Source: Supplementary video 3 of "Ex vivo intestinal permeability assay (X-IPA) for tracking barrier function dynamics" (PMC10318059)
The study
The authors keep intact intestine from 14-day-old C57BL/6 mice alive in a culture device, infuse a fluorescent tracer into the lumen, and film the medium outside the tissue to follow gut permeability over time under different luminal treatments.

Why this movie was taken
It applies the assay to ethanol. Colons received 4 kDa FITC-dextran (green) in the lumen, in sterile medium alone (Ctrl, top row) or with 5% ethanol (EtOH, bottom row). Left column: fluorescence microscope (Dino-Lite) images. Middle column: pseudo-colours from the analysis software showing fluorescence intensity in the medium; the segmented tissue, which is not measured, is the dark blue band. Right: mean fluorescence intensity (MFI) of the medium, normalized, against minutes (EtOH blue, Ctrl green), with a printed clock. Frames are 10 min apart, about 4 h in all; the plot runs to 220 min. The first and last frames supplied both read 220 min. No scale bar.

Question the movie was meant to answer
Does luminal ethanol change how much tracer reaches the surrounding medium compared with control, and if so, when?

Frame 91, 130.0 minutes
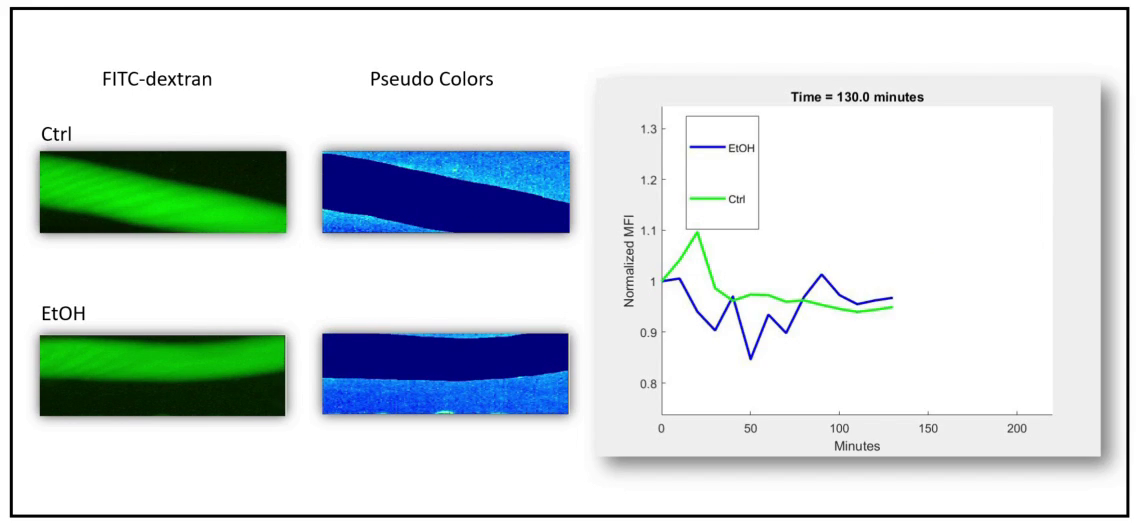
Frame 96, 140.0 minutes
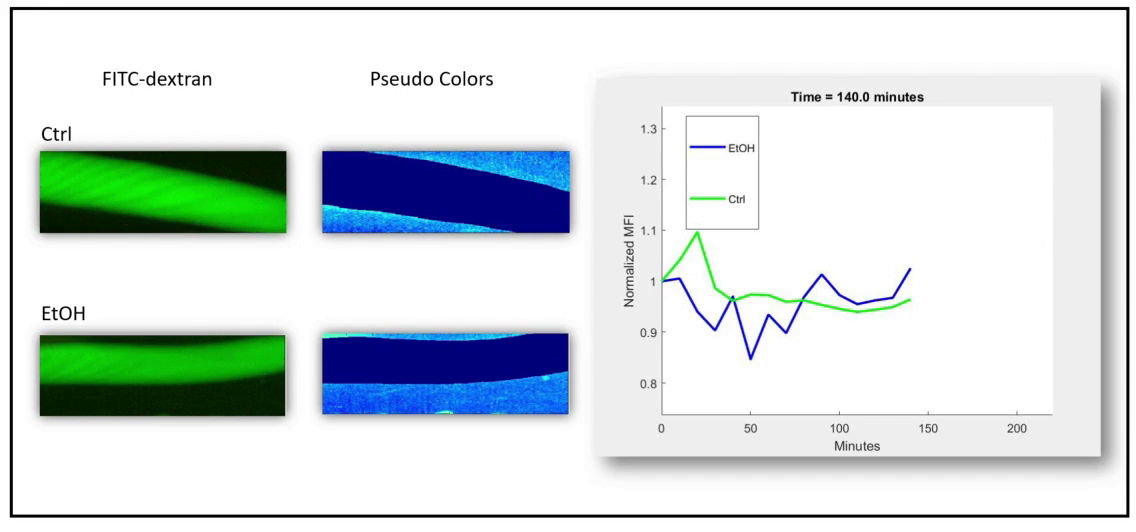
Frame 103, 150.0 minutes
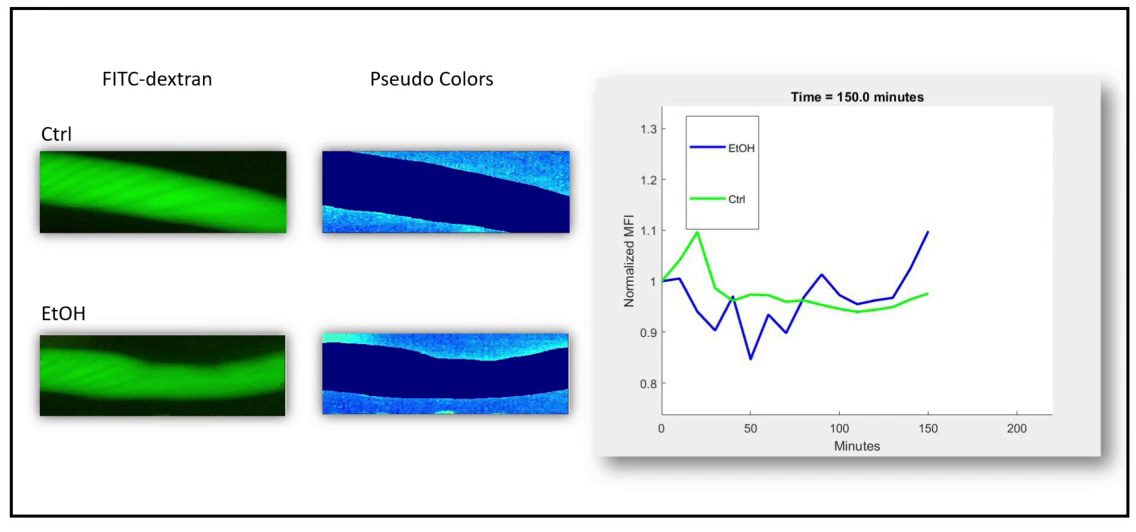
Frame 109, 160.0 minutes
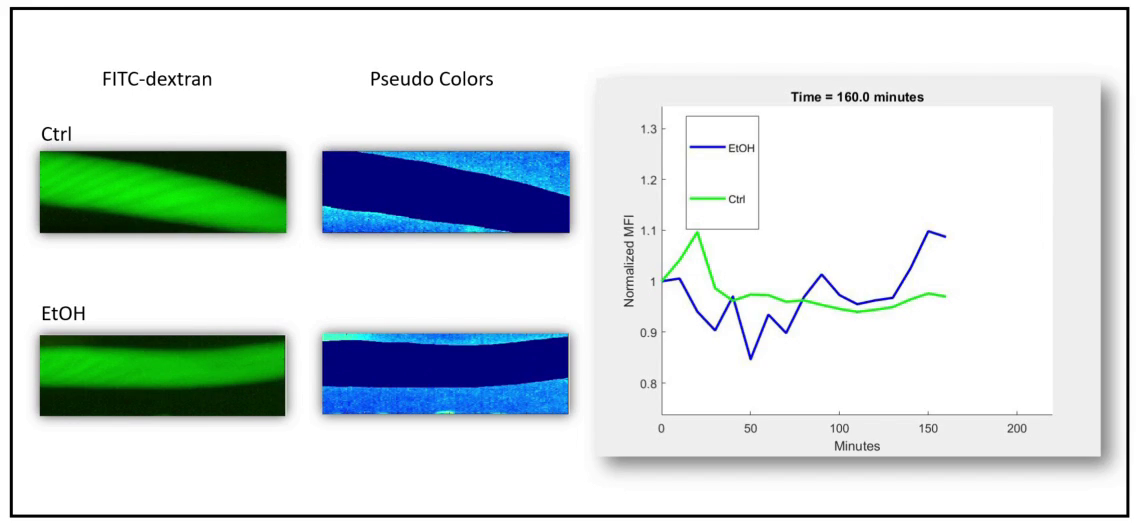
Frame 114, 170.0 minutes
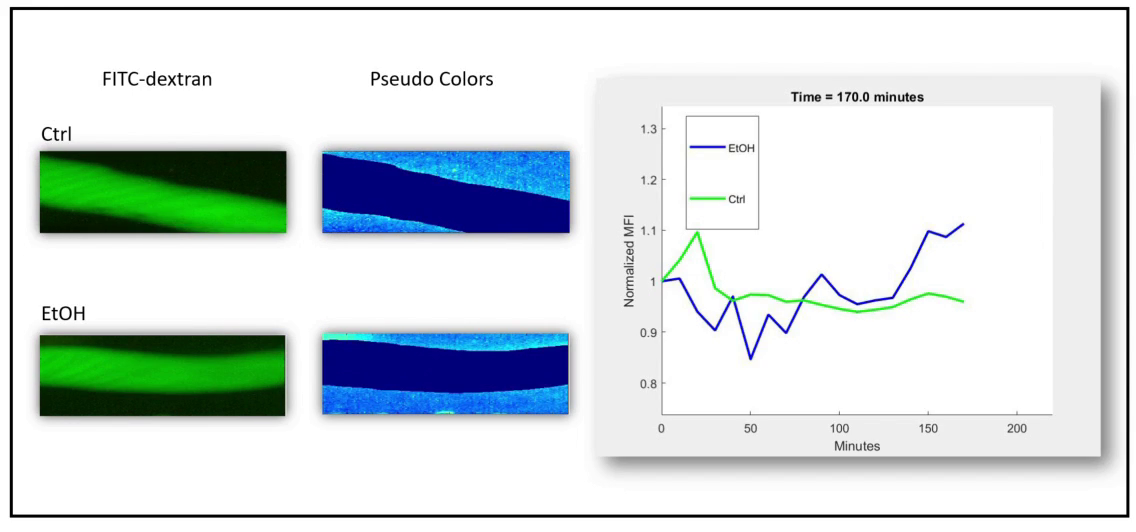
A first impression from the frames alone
Delayed, steepening tracer escape from the ethanol colon while it lies nearly still. Seen: the ethanol reading goes from about 0.97 at 130 min to 1.10 at 150, pauses, then rises in growing steps (about 1.155, 1.20, 1.25, 1.33 from 190 to 220 min). Control ends near 1.055. The last rises occur with little movement, on both flanks and without a plume. Inference: the upward curve suggests permeability itself is still increasing, or tracer is crossing the wall with a lag. A fixed leak from a fading lumen into the medium would tend to flatten unless wall transit is slow. The cause could be loosened junctions or scattered cell loss. There is one colon per condition.

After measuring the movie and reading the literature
Ethanol gut leak: late speed-up remains unproven
In the one ethanol-treated mouse colon filmed, dye outside the gut rises more than in its control, but whether the leak truly starts late and speeds up cannot be settled: one side of the gut brightens from about an hour, the other only after about 160 minutes, and gut movement changes which medium the plotted average includes.

A test came out against my first conclusion, so that comes first. I had argued that the late start of the ethanol curve is made by the colon moving and changing which medium is averaged. When the share of medium from each flank is held constant, the curve still stays flat to 130 min and then rises to 1.40. Movement explains the dip and the bump at 150 min, not the whole delay.

What is seen, in one ethanol and one control colon: the printed curve is as described, both flanks brighten, and the wall is nearly still from 180 to 220 min. Ethanol exceeds control. The paper reports this at 4 h with seven dots per group (Fig. 1L).

The flanks disagree about timing. Below the colon, all three thirds have brightened by 110-130 min, and a fixed box begins rising at about 50-60 min. Above it, medium near the wall is brighter at the start, is lower by 90 min, and climbs only after about 160 min. It is largely out of view between. Early glare from the brighter lumen could mask a rise there, but that is untested.

They also disagree about acceleration. Above, three of three testable bands curve upward from 150 min, even after subtracting control. Below, six of twelve overlapping bands curve upward, none after subtracting control and none without the last two frames. Control curves upward in four of four bands. The last frame also shows a slightly wider edge, and a glow sits at the upper left from the first frame. So a late burst is possible but not shown.

The cause is untested. The claim that a constant leak should flatten is weak: the lumen is fed at 0.5 mg/mL, while the medium reads near the foot of the calibration, so a constant leak should look straight (inference). The authors' Caco-2 layers lose resistance at once in ethanol and nearly recover by about 4 h, which gives no support to growing injury, though the systems differ. The nearest outside result, Caco-2 leak within an hour of 1-5% ethanol (PMC3588079), resembles the lower-flank onset.

No other movie contains ethanol. Late upward bends also appear by eye in one of three colon EGTA traces and in some untreated controls, so the shape is not specific to ethanol.

Conclusion: the ethanol excess is real and already published. Delay and acceleration depend on the side measured and cannot be settled from one colon. Fixed regions on both sides of the authors' replicate colons would be the next step.

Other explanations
1. Permeability still increasing late (first reader): about 25%. For: upper flank 3 of 3 bands, also after control subtraction; both flanks jump at 210-220. Against: lower flank 0 of 12 after control subtraction and 0 of 12 without the last two frames; Caco-2 resistance in ethanol falls at once and nearly recovers by about 4 h, though that is another system.
2. Constant leak with slow wall transit: about 35% as contributor. A lag near 50 min fits the lower flank, not the upper. The reader's point that a fixed leak must flatten is weak: lumen infused at 0.5 mg/mL, medium near the foot of the calibration, order 1 ug/mL; a constant leak should be straight (inference).
3. Shared drift (gain, illumination, evaporation, pH): contributes. Control fixed box 23.1 to 26.9 from 130 to 220. Against as sole cause: EtOH rises more; step correlation only 0.28-0.44.
4. Local leak, port or tissue glow at upper left: about 25% as contributor; present from frame one. Against as sole cause: the upper middle and right also brighten (29 to 46, 35 to 57, 150 to 220 min).
5. Final-frame blur: lower-edge width 6.2 to 7.6 px; may add to the last near-wall jump (+10.4 at 2-4 px v +3.0 at 17-19 px, 200 to 220).
Tests that would decide and cannot be run here: replicate ethanol colons in fixed regions, tracer added at staggered times, large-dextran co-infusion, ZO-1 and caspase stains, and a dye-free background.

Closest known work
Nearest: PMC10318059 (source, opened): same assay and the same ethanol excess at 4 h. Left as new: only the unreplicated time course of one colon.
PMC3588079 (passages opened): Caco-2, ethanol 1-5%; resistance falls and a small fluorescent tracer's flux rises over time, extreme at 60 min. Like the lower-flank onset; differs in being a monolayer with no 4 h course in the passages read.
PMC4165763 (passages): ethanol raises 4 kDa FITC-dextran passage in Caco-2 at 3 h; endpoint.
PMC3339854 (passages): 10-40 mM ethanol for 3 h raises 4 kDa dextran leak in spheroids; far lower dose.
PMC5727288 (passages): 3 h ethanol in Caco-2, 4 and 40 kDa dextran, JAM-A; endpoint.
PMC4102535 (passages): rat duodenum, 15% ethanol for 30 min raises permeability; opposite tracer direction.
PMC10889482 (passages): continuous flux in Ussing chambers; method only.
My searches found no test of lag or acceleration in whole ethanol-treated colon; they were limited to open titles and abstracts.

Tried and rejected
Withdrawn: area mixing as the full cause of the delay; failed the constant-share test. Withdrawn: 'no late acceleration'; it rested on one lower box and fails on the upper flank. Movement as the cause of the 190-220 rise: rejected, wall nearly still. Lumen glare as the cause of the late rise: unlikely, lumen fades. Wall distance in the fixed box: small (0.023 per px v 0.060 per min). Repeated frames: playback pauses only. Concentration from S1B: abandoned, low end non-monotonic. Video 2 digitising: contaminated by the legend, unused. Part of a check's output was cut off; a check repeated it compactly. Note: permutation p-values assume independent points and are optimistic.

